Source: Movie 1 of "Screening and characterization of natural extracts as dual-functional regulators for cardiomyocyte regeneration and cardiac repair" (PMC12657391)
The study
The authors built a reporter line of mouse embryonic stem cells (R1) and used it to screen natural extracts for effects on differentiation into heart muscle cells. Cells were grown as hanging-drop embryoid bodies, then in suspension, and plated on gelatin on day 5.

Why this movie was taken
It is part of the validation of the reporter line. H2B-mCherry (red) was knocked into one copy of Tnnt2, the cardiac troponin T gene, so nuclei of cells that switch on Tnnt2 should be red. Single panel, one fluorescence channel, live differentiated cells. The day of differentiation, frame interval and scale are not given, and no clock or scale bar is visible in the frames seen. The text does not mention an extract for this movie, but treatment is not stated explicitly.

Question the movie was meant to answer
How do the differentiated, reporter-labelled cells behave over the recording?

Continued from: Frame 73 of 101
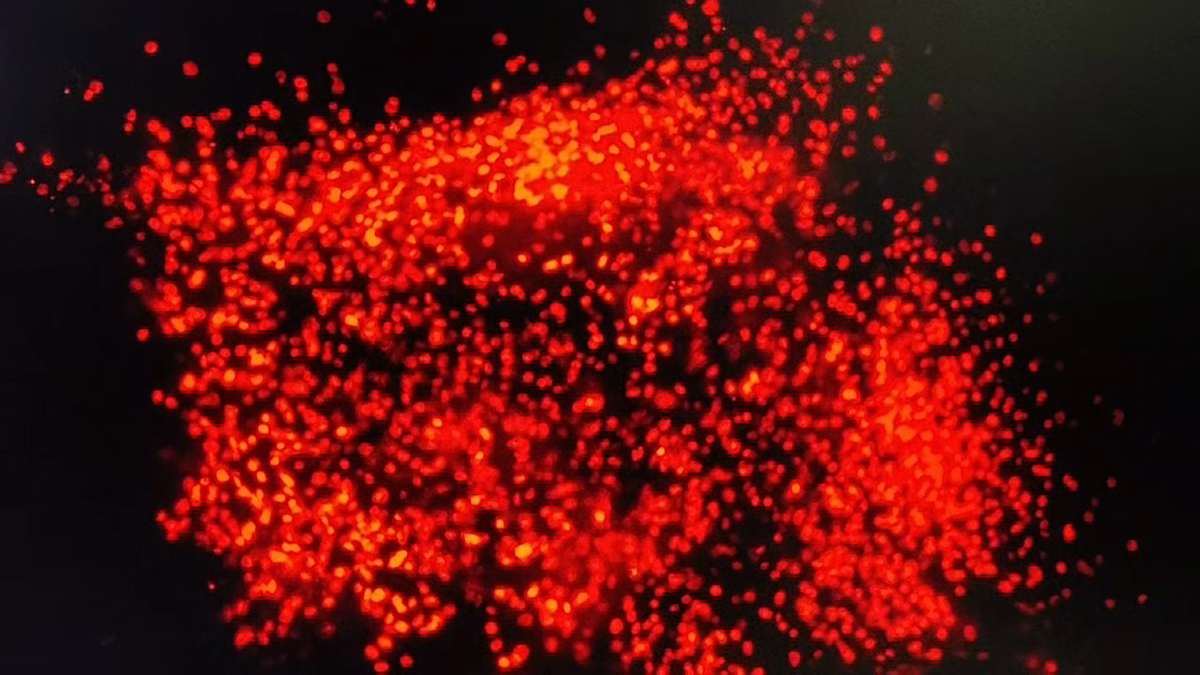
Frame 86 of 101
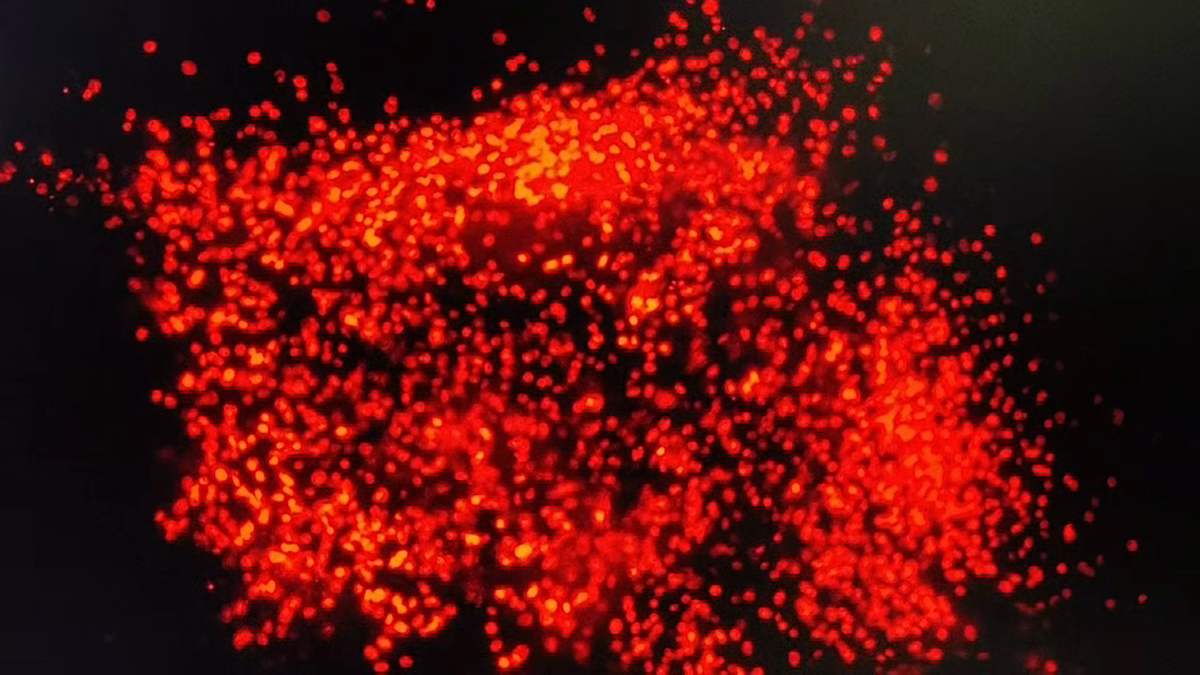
The troponin T-expressing sheet finishes its recoil and returns to rest. The last traces of displacement fade by about frame 80, and nuclei in the left part, upper ridge and right ridge are then back in their earlier arrangement to within the small residual error of the view. The few isolated nuclei beyond the upper-left edge that end slightly farther out fit a slight change of image scale.

The cycle is now complete: a pull over about four frames, a brief plateau and a recovery of more than twenty, with the layout restored. That is one twitch of coupled cardiac muscle. If the movie runs at ordinary video speed, the whole cycle lasted about a second. Contraction shorter than relaxation is also seen in single human stem cell-derived myocytes, where each phase lasts a few hundred milliseconds (PMC3984432).

No second pull follows here. The myocytes are probably resting, with calcium low, until the next excitation.

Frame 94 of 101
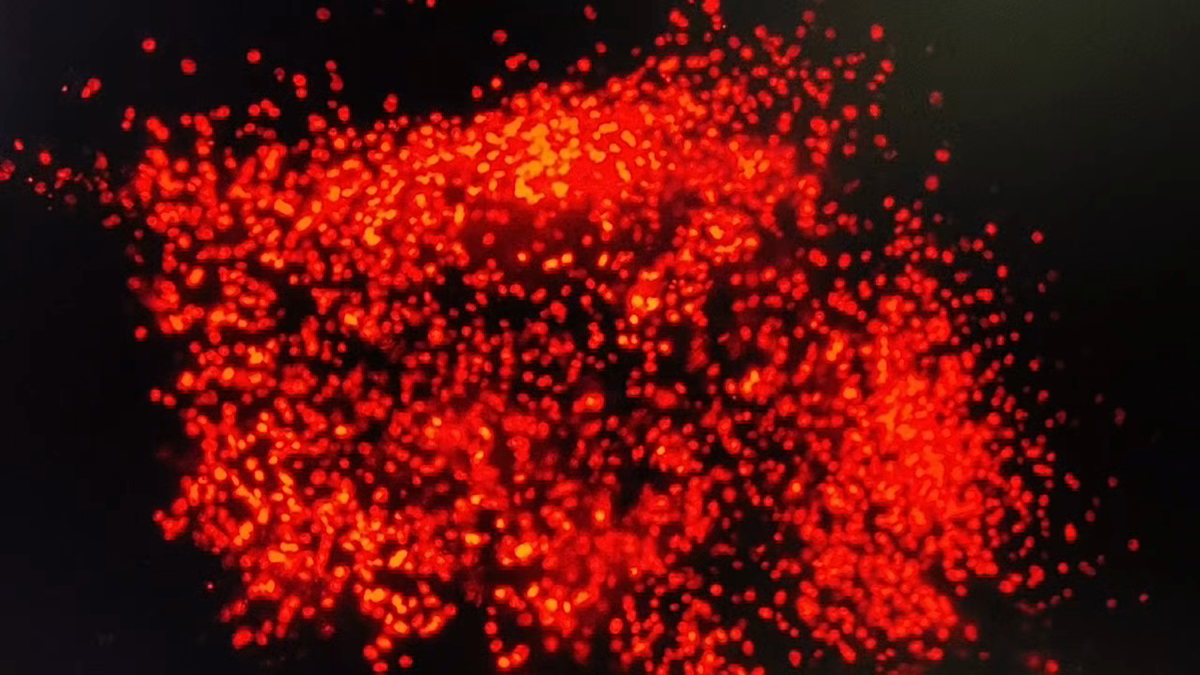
The troponin T-expressing cells stay at rest as the recording nears its end, with no new pull after the single contraction and relaxation. Nuclei in the upper ridge, the left margin and the loose tissue below keep their neighbours and spacing, and none clearly divides, migrates or changes reporter level.

Nuclei at the upper and middle left margin end a hair farther out, and so do scattered nuclei beyond the right ridge. Isolated nuclei shift as much as packed ones and no part of the sheet draws together or spreads against another, so this is a slight change of image scale and not the sheet lengthening.

The myocytes are probably between beats, with calcium low and tropomyosin blocking myosin. The pause before the next beat would depend on whichever cells pace this tissue, and the histone reporter cannot show which those are.

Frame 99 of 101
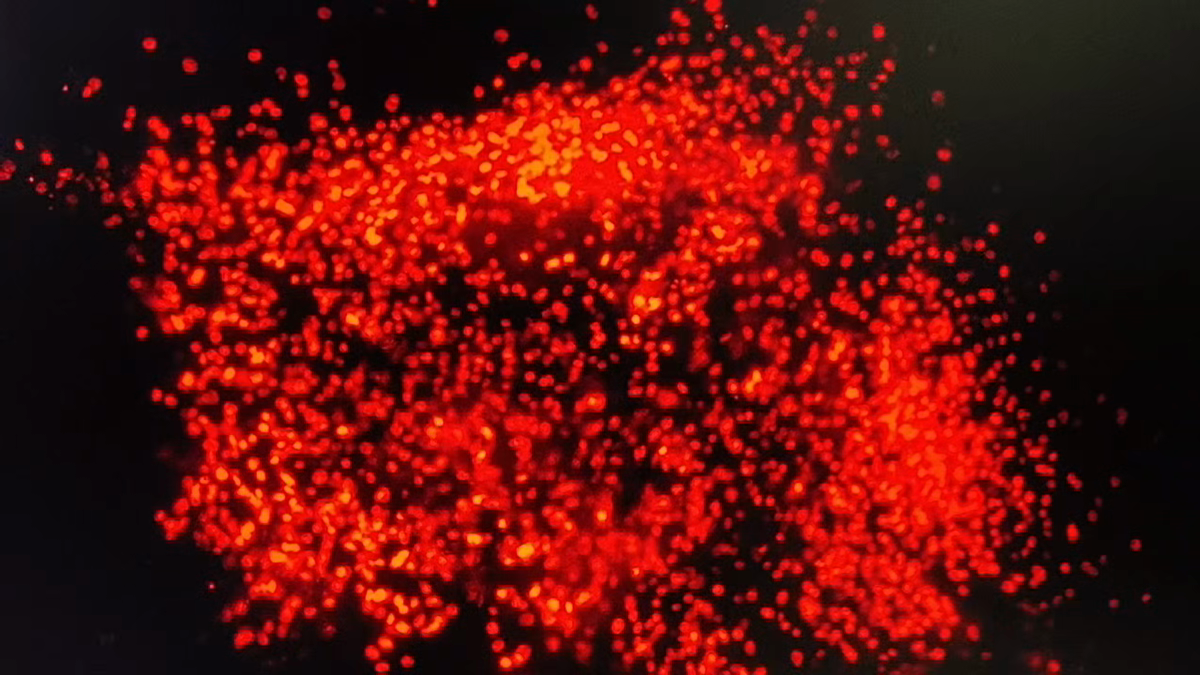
The troponin T-expressing cells remain at rest, with no second contraction, migration, division or change in reporter. Nuclei in the right ridge and the looser tissue beside it keep their neighbours and spacing in every frame. The left margin, the right ridge and isolated nuclei beyond both edges all shift very slightly the same way, which fits drift of the view. The earlier contraction looked quite different, because nuclei then converged in two regions, stretched the strip between them and recoiled.

The pause from the end of that twitch now spans nearly twenty frames, so the tissue either beats slowly compared with the length of this recording or contracted only once by chance. Nothing in the frames separates these.

The cells have therefore switched on Tnnt2, hold H2B-mCherry stably in their chromatin and belong to a tissue that can contract. Nuclei report that motion only as passengers, so which individual cells generated the force is not visible.

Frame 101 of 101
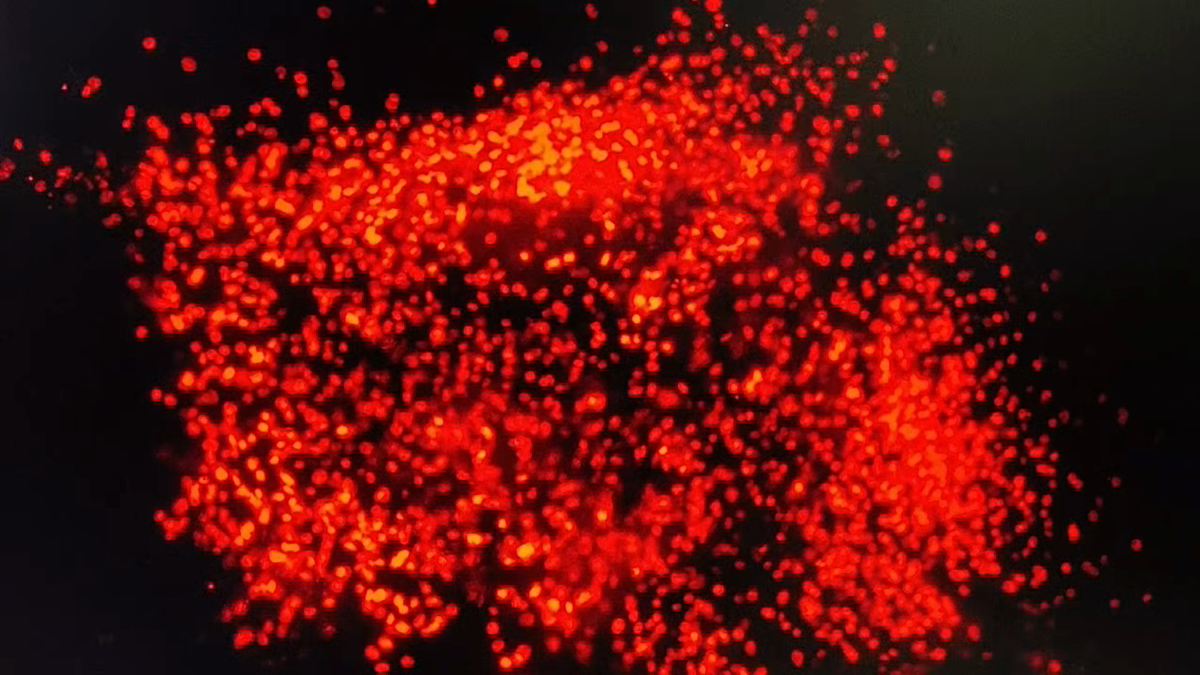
The troponin T-expressing cells do not visibly contract, migrate, divide or change reporter level in these last frames. Nuclei along the left margin and in the upper ridge keep their neighbours and spacing. Those at the right margin end at most a hair farther out, and isolated nuclei shift as much as packed ones, so this is no sign of myocytes pulling or relaxing.

The recording closes on a resting tissue whose layout was disturbed only once, by a contraction that began near frame 49 and had recoiled by about frame 80. That supports using the reporter to locate cells in contractile cardiac tissue, although specificity would need troponin T co-staining, since unlabelled cells could share the force. One twitch shows a working contractile apparatus somewhere in the sheet but gives no beating rate. The next beat, if there is one, lies beyond the end of the movie.

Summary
Cells in this plated embryoid body outgrowth have switched on Tnnt2, and the tissue they form contracts once during the recording. Tnnt2 encodes cardiac troponin T, which anchors the calcium-sensing troponin complex to tropomyosin on the thin filament. The same locus drives H2B-mCherry, a long-lived histone that marks the chromatin of cells that have expressed it, so the nuclei act as passive markers of tissue movement and their brightness reports neither calcium nor force. From frame 1, well over a thousand labelled nuclei form dense ridges around a looser interior, with single nuclei beyond the margin. The sheet rests until about frame 48. A pull then starts beside the right ridge near frame 49, reaches the left part and upper ridge one to two frames later and peaks at frames 53 to 57, when the most displaced nuclei have moved about half a nuclear diameter. Two regions shrink by roughly 3 to 6 percent in area and the strip between them is stretched. Relaxation is slower, about half complete by frames 67 to 69 and finished by about frame 80, with nuclei back beside the same neighbours. No second contraction follows by frame 101. The view also drifts and widens by about one percent, isolated nuclei included, but this does not produce the local convergence and recoil. No migration, division or reporter change is seen.

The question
The movie answers the question largely. The reporter-labelled cells keep their nuclear label and their places, and frames 49 to 80 show them carried through one complete contraction and relaxation, as expected of coupled, functioning heart muscle cells. It does not show that every labelled cell contracts, because some may be dragged by neighbours, and without a troponin T co-stain it cannot show that the label is specific. Rhythm is not shown either. About 48 quiet frames precede the twitch, and none repeats in the 52 frames after its onset. If the movie runs at 30 frames per second, the twitch lasted about one second and the rate would be below about 35 beats per minute, near the low end of the mean rates of about 29 to 78 reported for mouse iPS cell-derived myocytes (PMC7169008), but the true frame interval is unknown. Any treatment effect is untestable without a control.

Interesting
1. The right side contracts and relaxes slightly before the left. An excitation may spread from the right, or regions may differ in how quickly they shorten; in human myocyte sheets mechanical contraction can start at several sites that do not follow the electrical order (PMC7511828). The order is measured but rests on one beat and a difference of one to two frames. Calcium or voltage imaging over many beats would test it.

2. The sparse strip between the two contracting regions is stretched by up to about 5 percent. It may hold fewer myocytes, immature ones, or unlabelled cells that transmit force passively. The stretch is clear but its cause is not. Staining for all nuclei, troponin T and connexin 43 after recording would tell.

3. Single labelled nuclei lie well outside the sheet. Those beyond the right ridge hardly follow the contraction, while some beyond the upper-left edge shift part of the way with it and may be tethered by unlabelled cells, although drift contributes there. Their origin, by migration or by being left behind, is unknown. Time-lapse from plating, with phase contrast and membrane staining, would show it.

